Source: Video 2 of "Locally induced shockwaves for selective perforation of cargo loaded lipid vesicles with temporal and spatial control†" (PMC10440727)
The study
The authors focus a near-infrared optical-tweezers laser (1064 nm) on single opaque, light-absorbing polystyrene microparticles (2.8 µm, streptavidin-coated, containing iron oxide) close to giant unilamellar vesicles, and test how the pulse generated at the particle affects nearby lipid membranes. No living cells are in this movie.

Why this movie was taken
It shows a group of neighbouring vesicles in one field when a microparticle is illuminated. The vesicles are made of DPPC, a lipid in the gel phase at room temperature, and were prepared with Alexa 488 dye in sucrose inside and transferred to dye-free glucose outside. Widefield (epi) fluorescence, single greyscale panel, 60× water objective; brightness reports the dye, so bright discs are dye-filled vesicles. Laser power was between 1 and 5 mW. The movie plays ten times faster than real time; the frame interval and the moment of illumination are not stated. Scale bar 10 µm.

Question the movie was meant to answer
What happens to the dye signal, shape and position of each vesicle in the group over the recording, and do the vesicles behave alike or differently?

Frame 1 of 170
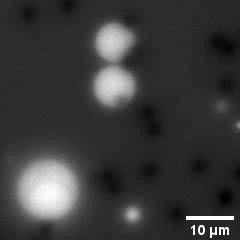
These giant vesicles are closed sacs of a single lipid, DPPC, whose straight saturated chains pack into a stiff gel below about 41 °C. Charged, water-soluble Alexa 488 crosses an intact bilayer very poorly, so it stays with the sucrose in the lumen. Sucrose is denser than the glucose outside, so the vesicles settle beside the beads. A gel membrane hardly flows or stretches: electric pulses left irreversible cracks in gel-phase vesicles where fluid ones formed pores that closed again (PMC5859178). The experiment asks whether a pulse from one laser-heated, iron oxide-loaded bead can breach such membranes, and how far its effect reaches.

For now the vesicles hold their dye: a sphere about 13 µm across, a close or touching pair of about 8–9 µm, and a few much smaller ones all stand out against dim surroundings. The largest has a brighter region, perhaps a second vesicle inside or overlapping it. The upper partner of the pair seems to bulge between two blurred dark spots, so absorbing beads may simply be shading its outline on either side; the lower has a notch, either a dent or a bead's shadow. The scattered dark spots match the absorbing beads in size. Nothing yet identifies the illuminated bead or shows leakage.

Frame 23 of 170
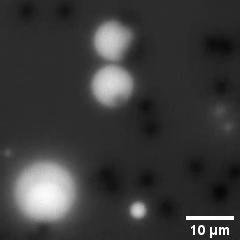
The vesicle membranes still act as intact barriers, and nothing here looks like a response to a pulse. The large vesicle and the pair keep their dye, diameter and outline while drifting less than about 1 µm. A breached vesicle would be expected to lose signal as dye diffused out.

The small vesicle near the large one, about 3 µm across, first blurs and dims, then returns sharp and brighter while straying up to about 2.5 µm and ending 1.5 µm from its start. Because the medium outside is dye-free, refilling is implausible, so it most likely moved through the focal plane by Brownian motion. The faint vesicles farther off and the one newly visible beside the large vesicle probably changed focus or drifted too.

The upper partner's bulge stays between its two dark, blurred beads, and the lower one's notch stays where a dark shade overlies the rim. Both features are therefore more likely shading by beads at another height than real shapes of the gel membrane. The beads shift slightly and individually, with no sudden displacement marking the illuminated one.

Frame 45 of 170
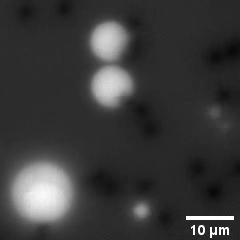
The membranes of the large vesicle and the pair still hold their dye, with steady signal and diameter, so none shows a breach or any response to a pulse.

The upper partner's bulge shrinks gradually into a nearly round outline, while the lower one's notch becomes crisper and moves a little along its rim. A gel bilayer should not smooth itself this easily at room temperature, so the membrane itself has probably not changed. One of the two dark beads flanking the bulge wanders outward over the same period, which would uncover more of a round vesicle. The crisper notch fits a bead at the lower vesicle's rim coming closer to focus. Rotation of a stiff, misshapen shell remains possible but is not needed.

The small vesicle again blurs and dims progressively. Since its signal recovered after the first fading, another drift out of focus is likelier than leakage, though only its return would settle this. The tiny one beside the large vesicle drifts out of the field.

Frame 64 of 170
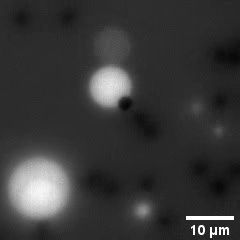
The upper vesicle of the pair has been breached. Between frames 59 and 60 it loses nearly 40% of its dye signal and is pushed about 1 µm closer to its partner, then drops to about 40% of the original by frame 61 and 20% by frame 64. Its disc stays full-sized and round, which fits a stiff gel shell that has pored or cracked without collapsing. The fractional loss per frame eases from nearly 40% to about 20%, so the openings may narrow or partly reseal after the first escape. Photobleaching and defocus explain this poorly, since the lower and large vesicles stay bright.

The two dark beads beside the upper vesicle vanish as it leaks, within a frame of each other. The simultaneous shift, leak and loss of beads suggest that a pulse at one of those two struck the membrane, though the laser itself is not visible. With the beads gone the disc is completely round, so its bulge was their shading.

A bead at the lower vesicle's rim sharpens, is suddenly lost from view together with the notch, then returns and stays in place through the breach. That vesicle keeps its dye, so bead contact alone does not cause leakage, and the notch was the bead's shadow.

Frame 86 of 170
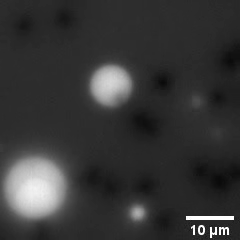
The breached upper vesicle finishes emptying: its remaining dye fades smoothly into the background, and its disc keeps roughly its diameter for as long as it can be made out. A complete seal would have trapped the residue, so at least some openings stayed permeable until the lumen matched the outside. This fits a gel bilayer, whose packed chains heal slowly. The shell may still be there, since only the dye is visible.

The lower vesicle stays round and bright, perhaps slightly dimmer but with no stepwise loss. As the bead against it goes out of focus, the notch returns at the same place, supporting a bead's shadow rather than damage. A bead then darkens from a faint haze into sharp focus about 5 µm from its rim, where none was visible before, and blurs again. The gradual darkening in one place suggests movement through the focal plane, perhaps a bead thrown up at the breach settling back, though its origin was not seen and the laser could be moving it. It causes no visible leakage.

The large vesicle holds its dye too. The small one sharpens and brightens, which supports drift in focus over leakage.

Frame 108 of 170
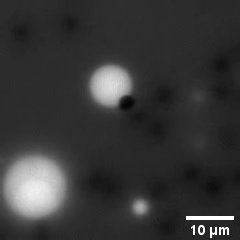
The surviving vesicle of the pair is jolted but stays closed. As the bead at its rim goes from sharp to invisible in a single frame (97–98), the vesicle jumps about 1.4 µm, roughly toward the bead's side, and over the next two frames it is driven back by about 1 µm each time. Its usual step is about 0.15 µm and the large vesicle barely moves, so this is local. A bead a few micrometres away also shifts over 1 µm and snaps into focus at frame 100. Repeated pulses, or forces from the laser trap on the beads, would probably do this; Brownian motion alone is unlikely.

A bead then sharpens gradually at the rim about 2 µm from the first contact, until it is about 3 µm across; whether it is the same bead is uncertain. While no bead is visible there, the vesicle is completely round and evenly bright, so the notch was shading rather than a scar in the gel shell.

No step or sustained decline in signal marks a breach. Its membrane remains closed to the dye even though its neighbour emptied beside it, so that leakage was selective. The large vesicle is likewise steady, and the small one only wanders and flickers in focus. The emptied vesicle stays dark, so its shell cannot be assessed.

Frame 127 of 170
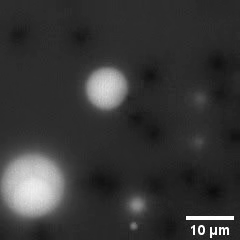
The surviving vesicle of the pair comes through more bead movements with its barrier intact. The bead at its rim fades, darkens again at nearly the same spot, then is lost from one frame to the next (117–118) as the vesicle steps about half a micrometre. Further steps of about 0.9 and 0.6 µm follow. During the last, a blurred bead beside it appears to leap nearly 6 µm in one frame, arriving in sharp focus (126), before blurring and moving back by over 2 µm. Such leaps are far beyond the beads' usual jitter, so the laser is probably acting here by pulses or trapping. The vesicle still ends as a complete, evenly bright disc about 9 µm across, roughly 1 µm from where it began. A leak like its neighbour's would have shown as a steep loss of dye, so the membrane withstood these disturbances.

A second bead, far from the large vesicles, sharpens and then fades over several frames, so slower excursions in height do not by themselves mark a pulse.

The large vesicle keeps its dye. The small one blurs and dims as a tiny vesicle appears beside it, most likely both moving relative to the focal plane. Leakage remains limited to the one vesicle.

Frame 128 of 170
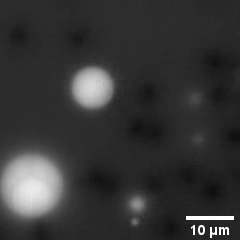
The surviving vesicle of the pair is abruptly pushed sideways, the strongest local mechanical kick so far. It moves about 3 µm in one frame, away from the side where the beads lie, about twice its largest earlier step. The large vesicle and the small one barely move, which argues against a stage shift or a skipped stretch of recording, and Brownian motion rarely carries so large a vesicle this far at once. Two nearby dark beads shift by about 2 and 3.5 µm in the same direction, across the vesicle's path rather than along it, while a third beside them stays put. A pulse from a heated bead, perhaps a brief vapour bubble driving flow, would probably do this; drag by the optical trap remains possible.

The gel shell moves as a whole: it stays round, about 9 µm across, with essentially unchanged dye. Being pushed is therefore not the same as being opened, although a slow leak could still emerge. The other vesicles also keep their dye.

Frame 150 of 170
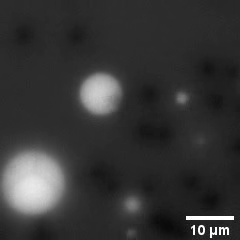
The surviving vesicle of the pair keeps its dye after the kick, so the slow leak I left open does not appear. Its disc is still about 9 µm across and at most slightly dimmer, whereas its neighbour lost about half or more of its signal abruptly. Moving the stiff shell bodily evidently did not open a dye-sized pore that lasted.

Its membrane then meets another bead: one sharpens at the rim, stays there while the vesicle drifts smoothly by about 2 µm, then blurs into a faint shadow overlapping the disc. The bead has probably slipped above or below the vesicle, and no second jump or stepwise loss marks a pulse. A separate pair of beads also sharpens and blurs during this interval, so excursions in height, or a small focus change, explain both without laser action.

The large vesicle remains filled. A faint distant vesicle brightens as it sharpens, while the tiny one fades; in dye-free medium, the brightening must be focus, and the fading probably is too.

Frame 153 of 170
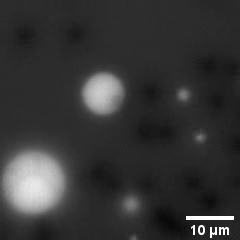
No new breach or kick occurs in this brief stretch: the surviving vesicle of the pair and the large vesicle keep their dye, size and round outline. The surviving vesicle only wanders by about half a micrometre, with none of the one-frame displacement seen earlier, so thermal motion or weak flow is enough to explain it. The faint shading on its flank persists as it moves, consistent with an out-of-focus bead still lying above or below it rather than with damage to the gel shell.

The clearest change is in a very small vesicle far from the large ones, which brightens steadily from a barely visible haze to a compact spot. It cannot gain dye from a dye-free medium, so it has most likely drifted into the focal plane, which shows again that dimming alone is poor evidence of leakage for vesicles this small. Another tiny vesicle is drifting out of the field.

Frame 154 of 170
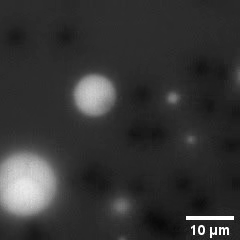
The vesicles show no breach or local kick here; the whole sample has moved together. The large vesicle, the surviving vesicle of the pair, the small vesicles and the scattered beads all shift about 2 µm in one frame, in nearly the same direction. A pulse at one bead would push nearby objects hardest and in different directions, so a stage movement is the likeliest cause. Bulk flow is less likely, since vesicles and beads of different sizes and heights keep their spacing. This contrasts with the earlier kick, when the surviving vesicle jumped while the large one barely moved.

Both large vesicles keep their dye and round outlines, so their membranes remain closed. The signal appearing at the field's edge is probably another vesicle carried into view. If the laser focus is fixed, the operator may be bringing a new target to it, but no visible bead stays behind as a firmly trapped one would.

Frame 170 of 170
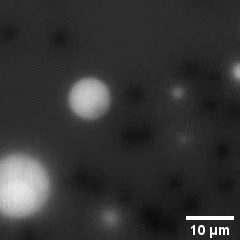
The group ends with its membranes behaving unequally: one vesicle of the original pair emptied, while its partner and the large vesicle still hold their dye and round outlines. All vesicles and beads first shift together by up to about 1.7 µm and come back by roughly half a micrometre, then the larger vesicles only jitter, so the stage movement probably finished here and no new kick or breach follows. The object entering at the field's edge now looks like another dye-filled vesicle.

The tiniest vesicle sharpens brightly and then fades to a haze, and another small one wanders by nearly 2 µm. Both fit Brownian motion, the fading being loss of focus, though leakage from the tiniest cannot be excluded.

Across the recording, both surviving vesicles have dimmed by the same 10% or so, the large one smoothly, which suggests photobleaching rather than leakage. Dye release was selective and lasting, whereas the vesicle that was kicked repeatedly moved without opening. Probably only a pulse very close to, or well coupled to, a membrane cracks this gel shell, though pre-existing weak spots could also matter; unmarked illumination leaves the causal bead unidentified.

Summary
DPPC vesicles are closed sacs with stiff, gel-phase membranes that hold Alexa 488 in the lumen, so dye signal reports whether the barrier is intact. Times are frame numbers because the frame interval is unknown. Through frame 59, the large vesicle (about 13 µm) and the pair (8–9 µm) keep their dye. Between frames 59 and 60, the upper vesicle of the pair loses nearly 40% of its signal, is pushed about 1 µm toward its partner, and the two beads beside it vanish by frame 61. It falls to about 20% by frame 64, has nearly or fully emptied by frame 86, and never refills. Its partner stays filled through repeated bead encounters and jolts: about 1–1.4 µm per frame at frames 97–100, smaller steps at 117–126, and about 3 µm at frame 128. The common shift at frames 153–156 is probably stage movement. Breach probably requires a pulse close to, or well coupled to, a membrane, with slow gel healing keeping openings permeable. The illumination itself is never visible in the frames, so the bead and moment responsible are inferred.

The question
The vesicles behave differently. The upper vesicle of the pair loses its dye (frames 59–86) while its visible disc stays round and nearly the same size; its earlier bulge was shading by the two beads. The touching lower vesicle keeps its dye, diameter and outline, but is jolted several times. The large vesicle keeps its dye and size and mostly drifts, ending partly outside the field. Both survivors dim by about 10% overall, smoothly in the large one, as photobleaching would do. The smallest vesicles wander and change focus, so their leakage cannot be judged. The movie answers clearly for the three larger vesicles (frames 1, 59–64, 127–128 and 170), but only partly for the whole group.

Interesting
The breached vesicle empties without visible collapse, fastest at first (nearly 40% per frame) and then at about 20% per frame. Its openings may have narrowed or partly resealed. I am confident of the slowing, less so of the cause. In the study's fluid-phase EPC movie, the visible disc instead shrinks as the dye is lost; gel-phase vesicles elsewhere crack irreversibly under electric pulses (PMC5859178). Timed imaging with a membrane dye and tracers of different sizes would test this.

The surviving vesicle is jolted repeatedly, by as much as 3 µm, without obvious dye loss, often as a nearby bead vanishes or leaps. Bodily pushing may load a membrane less than the local stress that opens it. I am confident of the movements and moderately confident that pulses or trapping forces caused them. Synchronised laser records, high-speed imaging and varied bead-to-membrane distances would test this.

The large vesicle keeps a brighter inner region, off-centre toward the same side, from frame 1 to 170. It could be a nested vesicle holding dye behind a second membrane, or one overlapping above or below. I am unsure which. Confocal stacks with a membrane label would decide, and breaching the outer shell would show whether an inner compartment survives.

